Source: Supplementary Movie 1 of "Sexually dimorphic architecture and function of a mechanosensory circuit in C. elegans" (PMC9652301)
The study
The authors compare how adult males and hermaphrodites sense harsh touch to the tail, testing which sensory neurons, interneurons and genes are involved, using behaviour, neuron silencing and calcium imaging.

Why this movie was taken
It is a representative recording of the interneuron AVG in a day-one adult lite-1(ce314) mutant male; this background is used because blue excitation light alone evokes signals in AVG. AVG expresses GCaMP6s (brighter when calcium rises), shown in false colour. The worm is trapped in a microfluidic channel, where a pressure-driven diaphragm presses the tail. Only the anterior part is shown, so the stimulated tail is out of view. Neurons in the head are bleed-through from the co-injection marker sra-6::WrmScarlet, not GCaMP. By the methods, acquisition was 10 Hz, with 100 frames before the first of three 2 s stimuli separated by 20 s. The printed clock (min:s) runs from 00:00 to 01:04. Scale bar 50 µm.

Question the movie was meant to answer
Does the calcium signal in AVG change when the male's tail is mechanically stimulated, and if so, when and where?

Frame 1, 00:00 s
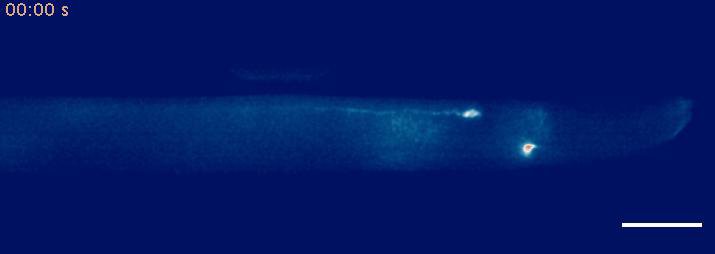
AVG is a single interneuron whose cell body lies in the retrovesicular ganglion, ventral and just behind the pharynx. In other work its axon has been traced along the ventral nerve cord to the tail, where it receives synapses from sensory neurons. It can therefore carry tail input to the head circuits that control movement. When the diaphragm presses the tail, touch-sensitive neurons there should be excited and may drive AVG through synapses or gap junctions. Depolarization would let calcium in through voltage-gated channels and brighten GCaMP6s. The lite-1 mutation matters because a light response could otherwise pass for a touch response.

The male is held nearly straight, and AVG is at its pre-stimulus baseline, with the first press due at about 10 s. GCaMP6s marks a compact soma and a thin, slightly beaded process running tailward along the ventral side before it fades into the body haze. This gives a starting level, but brightness in one frame mixes resting calcium with reporter abundance and focus. The brighter cell nearer the nose is probably a sra-6::WrmScarlet head neuron, so it says nothing about calcium but can help reveal movement or focus shifts. The diffuse glow around the gut and pharynx is probably autofluorescence.

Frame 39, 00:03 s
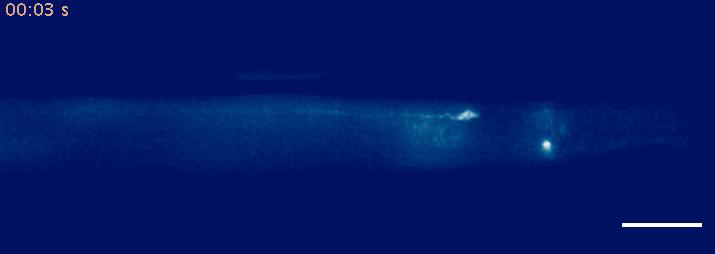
The male is moving his head before any press is due, while AVG shows no clear calcium response. His nose stays bent toward AVG's ventral side until about 2 s, then sweeps to the other side by about 2.4 s and fades from sharp focus near 3 s. Head and neck muscles can bend the nose while the channel restrains the trunk, so this is probably spontaneous searching or a struggle against confinement.

The sweep shears the neck. Within about 0.8 s, AVG slides roughly 10 µm tailward while the sra-6::WrmScarlet neuron moves about as far toward the nose, lengthening the gap between them from about 33 to 54 µm. The deep glow goes with the head neuron, so the pharynx and tissue around it probably slide past the ventral body wall that carries AVG, although a roll could add to the change. The whole anterior then moves back toward the nose.

The head neuron dims and becomes rounder although its reporter does not sense calcium. AVG's soma broadens by about half as the gap lengthens, yet its peak rises little, which fits a change of orientation better than a calcium rise. Later responses must exceed this movement-linked fluctuation.

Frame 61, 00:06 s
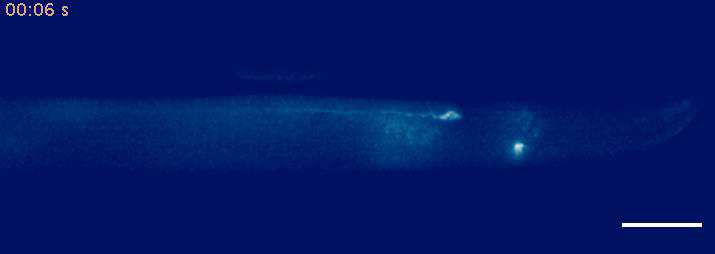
The male is still moving on his own before the first press, and AVG shows no sustained calcium rise. His anterior body slides about 10 µm toward the nose within the first second, then back about 20 µm by 6 s. AVG and the tissue glow around it travel together, so this is displacement of the body, probably by body-wall muscle contraction against the channel. Hidden tail movement or slight fluid flow could contribute.

The head moves as well: the nose returns to focus bent toward AVG's ventral side, and the sra-6::WrmScarlet neuron ends about 7 µm closer to AVG. Since a shorter gap also went with a ventral nose bend at the start, reversible head bending now seems likelier than a different neuron coming into view.

That neuron brightens around 4–5 s and then dims, although its reporter cannot sense calcium. AVG's soma and process stay near baseline, so movement alone is not clearly driving AVG here.

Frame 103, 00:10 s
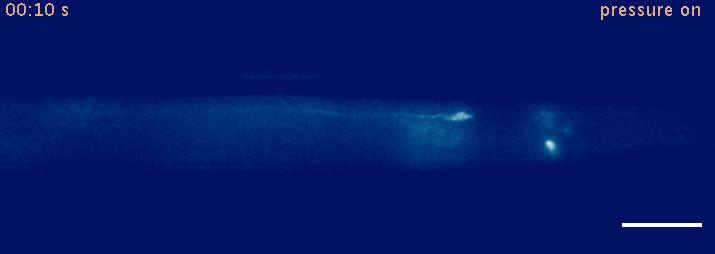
The first tail press has just begun, and AVG shows no clear calcium response yet. Its soma signal has drifted down by about a quarter since the start, reaching its lowest level near 8 s; the surrounding tissue glow did not fade with it, so this may be settling calcium, reporter bleaching or orientation. The soma is broader and slightly brighter now than at 7–8 s, but that began about a second before pressure came on. The press is only about 0.2 s old, and GCaMP6s reports calcium with a lag, so a response could still be developing.

Before the press, the male holds his nose ventrally, then sweeps it to the other side within about 0.4 s, just before 9 s. The AVG-to-head-neuron gap starts lengthening with the sweep and is about 20 µm longer within a second. The sweep at 2–3 s had the same sequence, so bending of the head away from the ventral side probably spreads into the neck and shifts the pharynx past AVG.

As pressure comes on, AVG, the head neuron and the tissue glow jump together about 15 µm toward the nose. The diaphragm may be pushing the body forward, or the male may be lunging, so displacement must be separated from any neural response.

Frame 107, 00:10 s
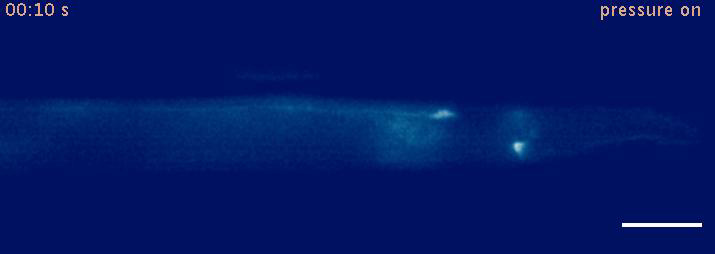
During the first half second or so of the press, the male's anterior body recoils tailward and AVG still shows no calcium rise. The head moves first: the sra-6::WrmScarlet neuron and the deep tissue glow begin sliding back while AVG's soma stays in place. About a tenth of a second later everything retreats together. AVG ends about 12 µm tailward and the head neuron about 20 µm, so the gap between them shortens by roughly 8 µm.

Rigid sliding alone would not shorten that gap, so head and neck muscle contraction or head tilt probably contributes, as the nose also comes back into view and focus. The recoil undoes most of the forward shift at pressure onset. It may be a muscular reaction, elastic rebound or a pull from the diaphragm. It is not obviously escape, since harsh tail touch usually drives worms forward.

AVG's soma flattens without clearly brightening, and its process becomes harder to follow, probably through a focus change. GCaMP6s lag could still hide an early response.

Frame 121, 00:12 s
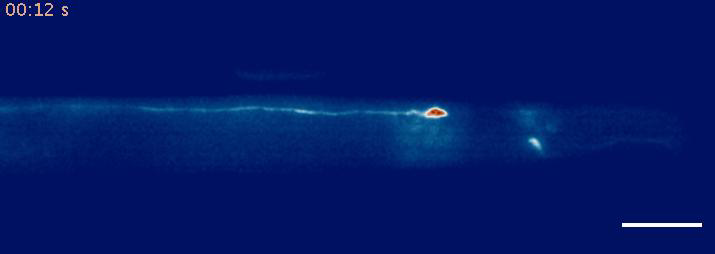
AVG now responds: its calcium climbs during the later part of the first tail press and is highest in this frame, just as pressure ends. The soma is barely brighter 0.8–1.0 s after onset, clearly brighter by 1.2 s, then rises steadily, well beyond its earlier movement-related fluctuations. The axon lights up over roughly 180–190 µm as a beaded thread. Its most tailward visible stretch gets going first, by a few tenths of a second, compared with the stretch next to the soma. That gradient fits input arriving from the tail, but a thinner neurite also fills with calcium faster, and the soma starts about as early, so no clean travelling wave is resolved.

Tail sensory neurons probably depolarize AVG through synapses or gap junctions, opening voltage-gated calcium channels along the axon and in the soma. Touch is known to raise calcium in the phasmid tail neurons PHA and PHB of other worms (PMC5307315). The gradual climb fits sustained input, but also slow calcium build-up and GCaMP6s kinetics.

The gap to the sra-6::WrmScarlet neuron lengthens by about 14 µm, yet that neuron does not brighten in parallel. The male's recoil was already over before AVG brightened. Refocusing may sharpen the axon, but is unlikely to explain the sustained soma rise, though feedback from movement could still contribute.

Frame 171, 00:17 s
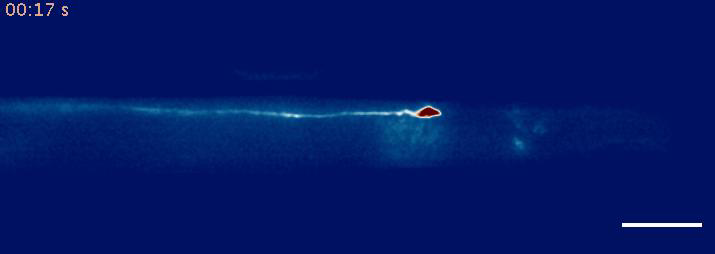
AVG stays strongly active well after the tail press has ended, but its calcium has begun to fall. The soma keeps brightening during the first second or two after pressure comes off, so the 12 s level was not the peak. It then sits at the top of the display range through 17 s, which hides the true peak and any early decline.

The axon is the better guide because most of it is below that ceiling. It peaks at about 14–15 s, two to three seconds after pressure ends, and by 17 s the stretch roughly 60–140 µm from the soma has lost a third to a half of its rise. The thread stays as narrow as before, so defocus is an unlikely cause; calcium removal now probably outpaces entry. The stretch nearest the soma has fallen least and remains brighter than at 12 s. GCaMP6s lag can account for some of the late peak, but lasting input or slow clearance probably adds to it.

The male lunges about 15 µm toward the nose by 15.6 s and recoils as far by 16.2 s, without any new calcium rise. The sra-6::WrmScarlet neuron dims to about half, probably through focus change or bleaching, while AVG stays bright, so a general brightness increase cannot explain AVG's response.

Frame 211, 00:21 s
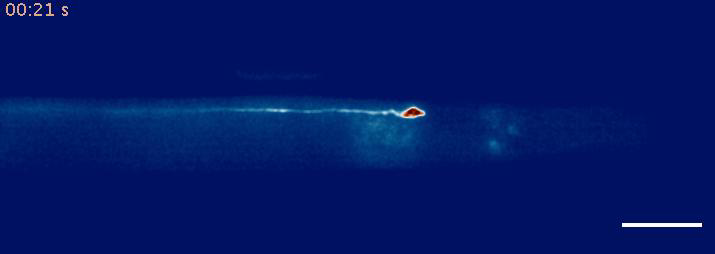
AVG continues its slow recovery, with no press due during this interval. Its soma stays at the display ceiling through about 18 s. Lower values then appear along its edge at 19–20 s and reach into the centre by 21 s, about nine seconds after pressure came off. The ceiling delays this sign, because the axon has been falling since before 17 s. Pumps and exchangers probably outpace calcium entry as depolarization wanes.

The recovery is uneven. The stretch next to the soma still holds about 70% of its rise at 21 s, whereas the axon beyond about 140 µm keeps only about a quarter. The thread nearer the soma stays narrow, so general defocus is unlikely; a thinner neurite may clear calcium faster, though tilt of the distant stretch could exaggerate the difference.

The male slides about 10 µm toward the nose, then nearly 20 µm tailward. The sra-6::WrmScarlet neuron dims further, then becomes rounder and recovers to nearly its starting level by 21 s, arguing against general bleaching. His movement continues as AVG's calcium falls, so shuffling alone does not sustain the response.

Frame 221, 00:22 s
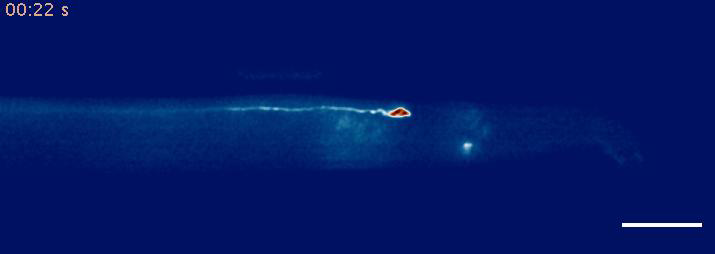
AVG stays strongly active about ten seconds after the first press. Its soma is just below the display ceiling in places, perhaps slightly lower than at 21 s, but the change barely exceeds frame-to-frame flicker. The axon near the soma is still bright and beaded. Calcium is therefore clearing slowly, probably because residual depolarization or slow extrusion offsets removal.

Meanwhile the male draws his head back with no press due. AVG retreats about 8 µm tailward and the sra-6::WrmScarlet neuron about 17 µm, shortening the gap by roughly 8 µm, mostly in the first half second. Only then does the nose come into focus, bent away from AVG's ventral side. Head muscles probably shorten or tilt the head first, so a short gap need not accompany a ventral bend.

The sra-6::WrmScarlet neuron sharpens and brightens, which must be focus. AVG does not brighten with it, so this head movement neither evokes a clear calcium rise nor resets the decay.

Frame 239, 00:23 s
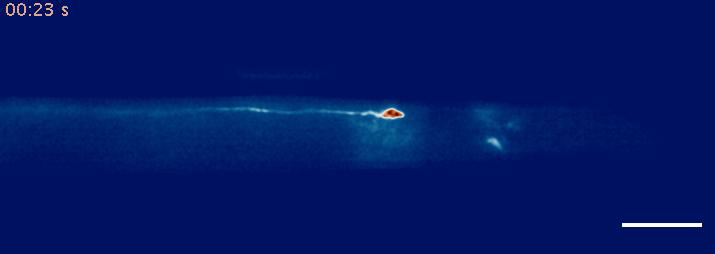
AVG stays strongly active about eleven seconds after the press, while the male's internal organs slide forward past it. AVG shifts about 4 µm tailward, but the sra-6::WrmScarlet neuron and the deep glow around the pharynx or gut move about 17 µm toward the nose, lengthening the AVG-to-head-neuron gap by roughly 20 µm.

The nose moves first, sweeping across to AVG's ventral side, and most of the lengthening follows. Because the nose had been bent the other way a second earlier, the neck may now be bending as the nose did then; a bend spreading back from the nose would stretch the ventral side and slide the pharynx past AVG. Earlier sweeps away from the ventral side, near 2 and 9 s, also came just before lengthening. Alternatively, trunk contraction may raise internal pressure and push the pharynx forward, while AVG stays nearly anchored with the ventral cord.

The head neuron stretches and dims, probably by tilt or roll. AVG's soma broadens slightly but is no brighter at its centre, so even this large internal shift does not visibly boost calcium. The axon barely changes, in keeping with slow recovery.

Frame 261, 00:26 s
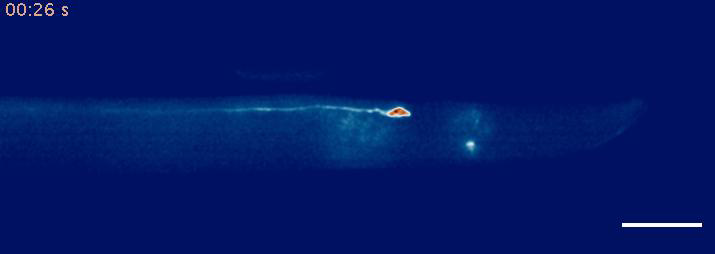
AVG's calcium is now falling more clearly, about fourteen seconds after the first press, though it remains far above baseline. The soma is near the display ceiling until about 24 s, then shows lower values across most of its area. Its outline and the nearby axon stay sharp, so defocus is an unlikely cause; extrusion and uptake probably now outpace calcium entry.

Meanwhile the internal organs slide back tailward. The sra-6::WrmScarlet neuron retreats about 15 µm and the deep glow nearly 20 µm, while AVG ends about 4 µm closer to the nose. The gap shortens by nearly 20 µm, reversing the earlier lengthening and supporting pharyngeal movement past an anchored AVG. The nose swings from the opposite side to AVG's ventral side between about 24 and 25 s, but organ retreat continues after it, so bend direction alone does not set the gap.

The head neuron rounds up, probably by tilting or rolling back. AVG's decline continues through this large movement, which evokes no new calcium rise.

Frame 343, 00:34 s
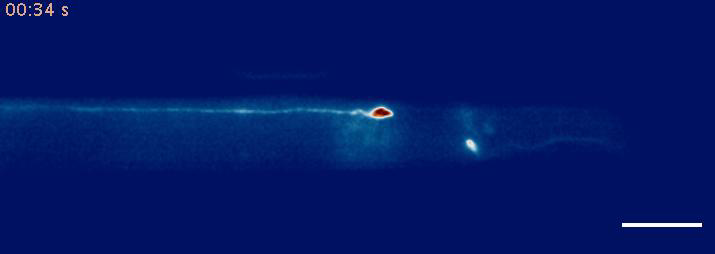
AVG responds again to the second tail press, repeating the first response. Its calcium keeps falling slowly from 26 s, in soma and axon, but is still well above baseline when pressure comes on at 32 s. The soma is dimmest 0.4–0.6 s into the press, when the head neuron dims too, so a focus shift deepens that dip. It is rising again by about 1 s and, as pressure ends at 34 s, has climbed back to the display ceiling in places. The axon relights and is traceable for about 200 µm tailward, with its most tailward stretch again a few tenths of a second ahead of the stretch near the soma. The repeated delay of about a second fits tail input that must build up, plus GCaMP6s lag.

The sra-6::WrmScarlet neuron also brightens late in the press, so refocusing may help. However, it was brighter still at 28–30 s, when AVG did not rise, so focus alone is an unlikely cause.

The male's nose swings away from AVG's ventral side near 27 s, and AVG drifts tailward. The press itself moves him: his anterior jumps about 8 µm toward the nose by 0.4 s, then recoils about 14 µm by 1.4 s, as it did at the first press. AVG and the head neuron move together, so the body is displaced with little neck shear. Movement feedback therefore remains possible.

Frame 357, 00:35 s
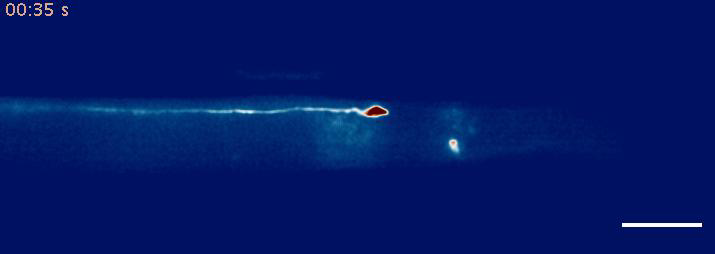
AVG's calcium keeps climbing after the second press ends, as it did after the first. The soma fills to the display ceiling within about the first half second, hiding its true peak. The axon also brightens, most clearly over the 100 µm nearest the soma. Because the rise outlasts the pressure, tail input or AVG's own depolarization probably persists, although GCaMP6s lag contributes. Since AVG started from an elevated level, this response adds to calcium left from the first press.

Most of the rise comes before the male's main head movement. Only afterward does the sra-6::WrmScarlet neuron slide clearly tailward, ending about 11 µm back with the deep glow, while AVG moves only about 4 µm. The shorter gap again fits the pharynx retreating past an anchored AVG, and the nose fades, probably by tilting out of focus. That order makes feedback from this retreat an unlikely cause of AVG's rise. The head neuron rounds and brightens modestly, so better focus could exaggerate the calcium increase.

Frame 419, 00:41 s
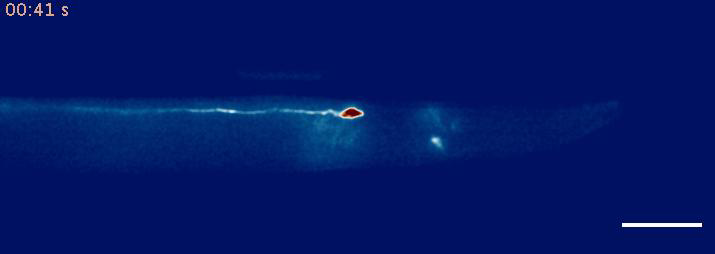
AVG remains strongly active for several seconds after the second press, then begins to recover. Its soma holds at the display ceiling, with slightly lower values along one edge from about 39 s. The axon, which is mostly below that ceiling, reaches its peak at about 36–38 s, two to four seconds after pressure ends, and falls steadily from about 39 s. By 41–42 s the stretch near the soma has lost about a quarter of its rise and the stretch beyond about 100 µm about half, while the thread stays equally narrow. Calcium removal has therefore probably overtaken entry, faster in the distant axon, as after the first press.

Meanwhile the male's pharynx probably slides forward past AVG and partly returns. The sra-6::WrmScarlet neuron and deep glow advance relative to AVG, lengthening the gap by about 15 µm by 38–39 s, before it shortens by roughly 10 µm, mostly after 40 s. His nose is bent ventrally while the gap lengthens, swings away by 40 s and returns by 41 s, so nose direction alone does not set the sliding. The head neuron dims at 37–38 s, probably by tilting, while AVG stays bright; it then partly recovers as the axon weakens, arguing against shared dimming.

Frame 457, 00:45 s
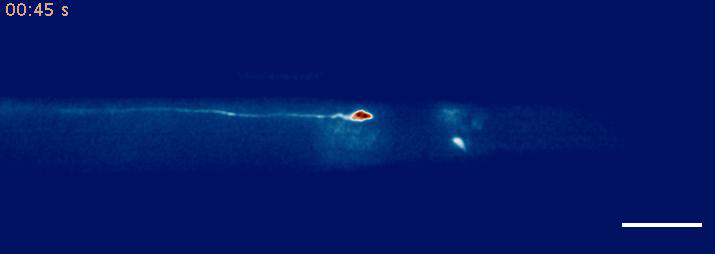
AVG is recovering from the second response, and its soma calcium has fallen clearly below the plateau while staying far above baseline. The soma is still almost filled at the display ceiling at 41–42 s, then shows lower values across much of its area by 43 s, about nine seconds after pressure ended. It left the ceiling after a similar delay the first time. The axon had already been falling since about 39 s, so the ceiling makes the soma's recovery look later than it is. The repeated time course points to a stable property of AVG or its input, probably waning depolarization combined with slow calcium extrusion. The sra-6::WrmScarlet neuron does not dim as AVG declines, arguing against bleaching or general dimming.

The axon nearest the soma weakens faster in the last second, as the head moves and the soma hardly changes, so tilt may contribute there.

The male's pharynx first retreats, shortening the gap by about 7 µm, then slides forward, lengthening it by roughly 15 µm after 44 s. His nose swings from the ventral to the opposite side during this advance, whereas at 23 s it swung ventrally. Neither swing clearly excites AVG.

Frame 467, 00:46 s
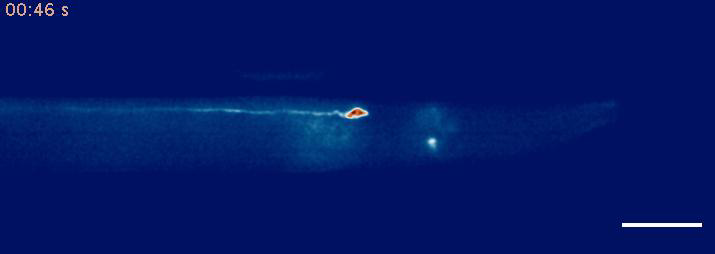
AVG keeps recovering slowly about twelve seconds after the second press. Its soma shows slightly lower values across its centre by the end, while its outline stays sharp. The axon is still visible, so calcium remains far above baseline and extrusion is probably still working against residual entry.

The male's body wall now shifts around his pharynx. AVG and its axon first slide about 11 µm toward the nose together, while the sra-6::WrmScarlet neuron advances only about 2 µm and the deep glow barely moves. Everything then retreats over about half a second, the head neuron by nearly 20 µm and AVG by about 14 µm, leaving the gap roughly 13 µm shorter. I earlier called AVG anchored, but it can clearly move with the ventral body wall, so the gap reflects sliding of both layers.

The nose ends bent toward AVG's ventral side, probably through head muscle contraction, and the head neuron rounds up, probably by tilting. None of this evokes a new calcium rise.

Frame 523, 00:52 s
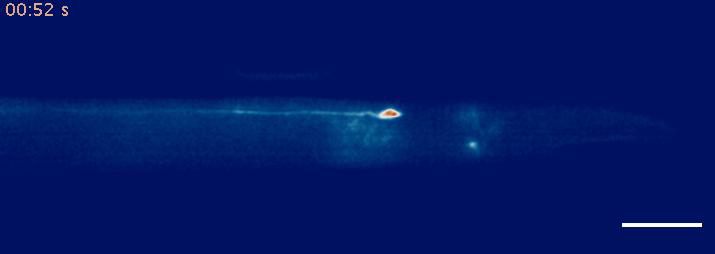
AVG keeps recovering while the male's anterior body shortens and then lunges forward. By 51 s, about 17 s after the second press, the soma shows lower values across most of its area. Its edge stays sharp, so extrusion and uptake probably outpace entry, but calcium is still above baseline with the third press due about 54 s.

AVG slides about 13 µm tailward by 51 s, mostly between 47 and 50 s, while its axon buckles into small waves. Ventral muscle contraction probably shortens the cord faster than the axon can take up slack. The nose stays bent ventrally until about 51.4 s, which fits this.

The nose then sweeps to the opposite side by about 51.6 s, as the lunge gathers speed, and straightens by 52.2 s. Between 51 and 52 s, AVG moves about 32 µm toward the nose and the sra-6::WrmScarlet neuron nearly 40 µm, lengthening the gap by roughly 8 µm. The axon pulls straight and looks fainter, perhaps through stretching, calcium loss or defocus. AVG's centre is marginally brighter at 52 s, no more than flicker, so even this lunge evokes no clear calcium rise.

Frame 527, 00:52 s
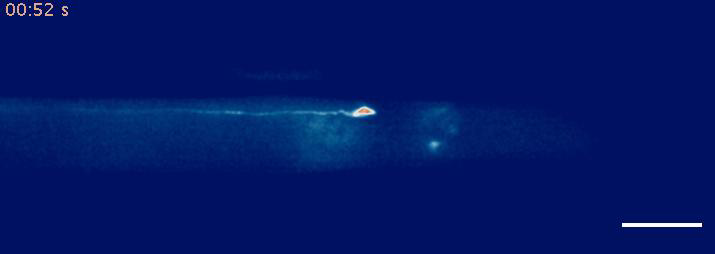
The male recoils within about 0.2 s, before the third press is due, and AVG shows no calcium response. Its soma centre is slightly lower than a moment ago, reversing the marginal rise after the lunge, which supports calling that rise flicker.

The recoil looks like rapid shortening of the anterior body. The sra-6::WrmScarlet neuron retreats about 24 µm and AVG about 16 µm, while a bright stretch of axon well behind the soma shifts only about 4 µm. The axon between them must take up slack, and it kinks more just behind the soma. Body-wall muscles probably contract together on both sides, as there is no clear bend, though elastic rebound from the lunge could contribute.

The gap between AVG and the head neuron shortens by about 8 µm, mostly in the first tenth of a second, so the head leads. The deep glow also retreats slightly more than AVG, consistent with pharyngeal sliding. The nose fades, probably by tilting out of focus.

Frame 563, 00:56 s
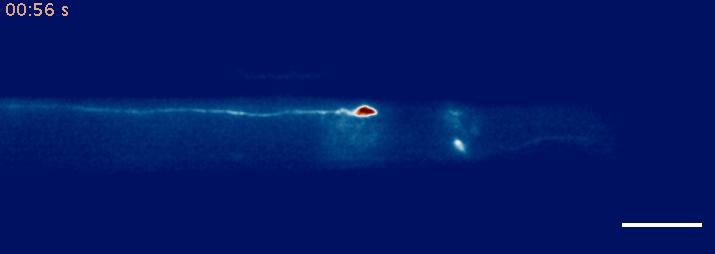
AVG responds to the third tail press, as it did to the first two. Its calcium drifts down to its lowest level of this interval around pressure onset at 54 s and is still low roughly half a second in. The soma is slightly brighter by about one second, then climbs to the display ceiling in places by the time pressure ends. The axon relights as a beaded thread traceable over more than 200 µm, to the edge of view, and its most tailward stretch again leads the stretch near the soma by about half a second. The repeated delay of about a second fits tail input that must build up, plus GCaMP6s lag.

Just before and during the rise, from 0.6 to 1.4 s after onset, AVG slides about 17 µm tailward while the sra-6::WrmScarlet neuron and deep glow move much less, lengthening the gap by about 13 µm. AVG has now moved 14–17 µm tailward within the first 1.4 s of all three presses, so the press itself probably provokes a recoil, actively or by moving the body. Such feedback could add to the response, but spontaneous recoils of similar size, at about 16, 47 and 53 s, evoked no rise, and the first press's recoil ended before AVG brightened. The head neuron brightens sharply only at the end, so refocusing could exaggerate only the last step.

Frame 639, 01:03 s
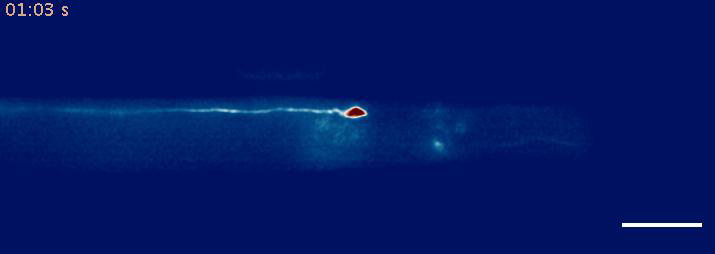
AVG stays strongly active for more than seven seconds after the third press, but its axon shows that calcium is already falling. Calcium keeps rising after pressure ends: the soma fills to the display ceiling within about a second and stays there, hiding its peak. The axon peaks at about 58–60 s, two to four seconds after pressure comes off, then declines. By 63 s the stretch near the soma has lost about a fifth of its rise and the stretch beyond about 100 µm roughly 40% or more. The thread stays narrow, so this is probably calcium recovery, faster in the distant axon, as after the earlier presses. The persistence still suggests prolonged tail input or lasting depolarization with slow extrusion. The ceiling hides whether soma responses grow or adapt, although peak axon brightness is similar each time.

The male's anterior slides about 10 µm toward the nose in the first one to two seconds, and recoils about 15 µm in the last. The AVG-to-head-neuron gap shortens by roughly 7 µm overall, probably through pharyngeal sliding or head tilt. The sra-6::WrmScarlet neuron brightens by 57 s, then dims steadily, probably by tilt, with possible bleaching. AVG's soma does not follow this dimming closely, so its plateau is not a shared brightness change. All three presses were followed by a calcium rise in both soma and axon, supporting an AVG response to tail stimulation.

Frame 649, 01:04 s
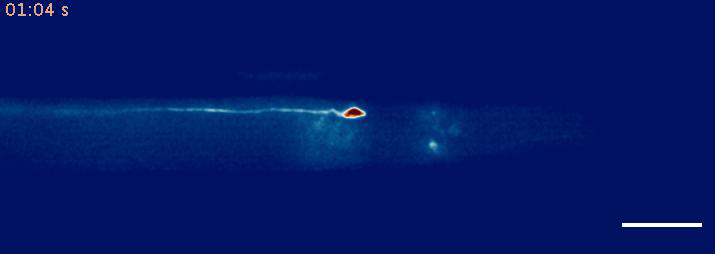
AVG's recovery from the third response now becomes visible in the soma, about eight seconds after pressure came off. Lower values appear along the tailward, inner edge of its soma midway through this interval and persist to the end, while the centre stays near the display ceiling. The axon near the soma also dims, continuing a decline that began before 63 s. The first two somatic plateaus began to erode at the edge after a delay of several seconds too, so calcium removal is probably outpacing entry again, although slight tilt could contribute.

The male's nose swings from the far side back toward AVG's ventral side. The AVG-to-head-neuron gap lengthens by about 5 µm, then shortens by about 7 µm, and the sra-6::WrmScarlet neuron ends no dimmer, arguing against general dimming.

Across the movie, AVG's soma and axon brighten about a second into each press and stay active for many seconds afterward, whereas spontaneous movements evoke no comparable rise. Each press also comes with a recoil, but recoils without a press leave AVG unexcited. This supports tail-evoked excitation in this male, but cannot identify the sensory neurons or synapses responsible.

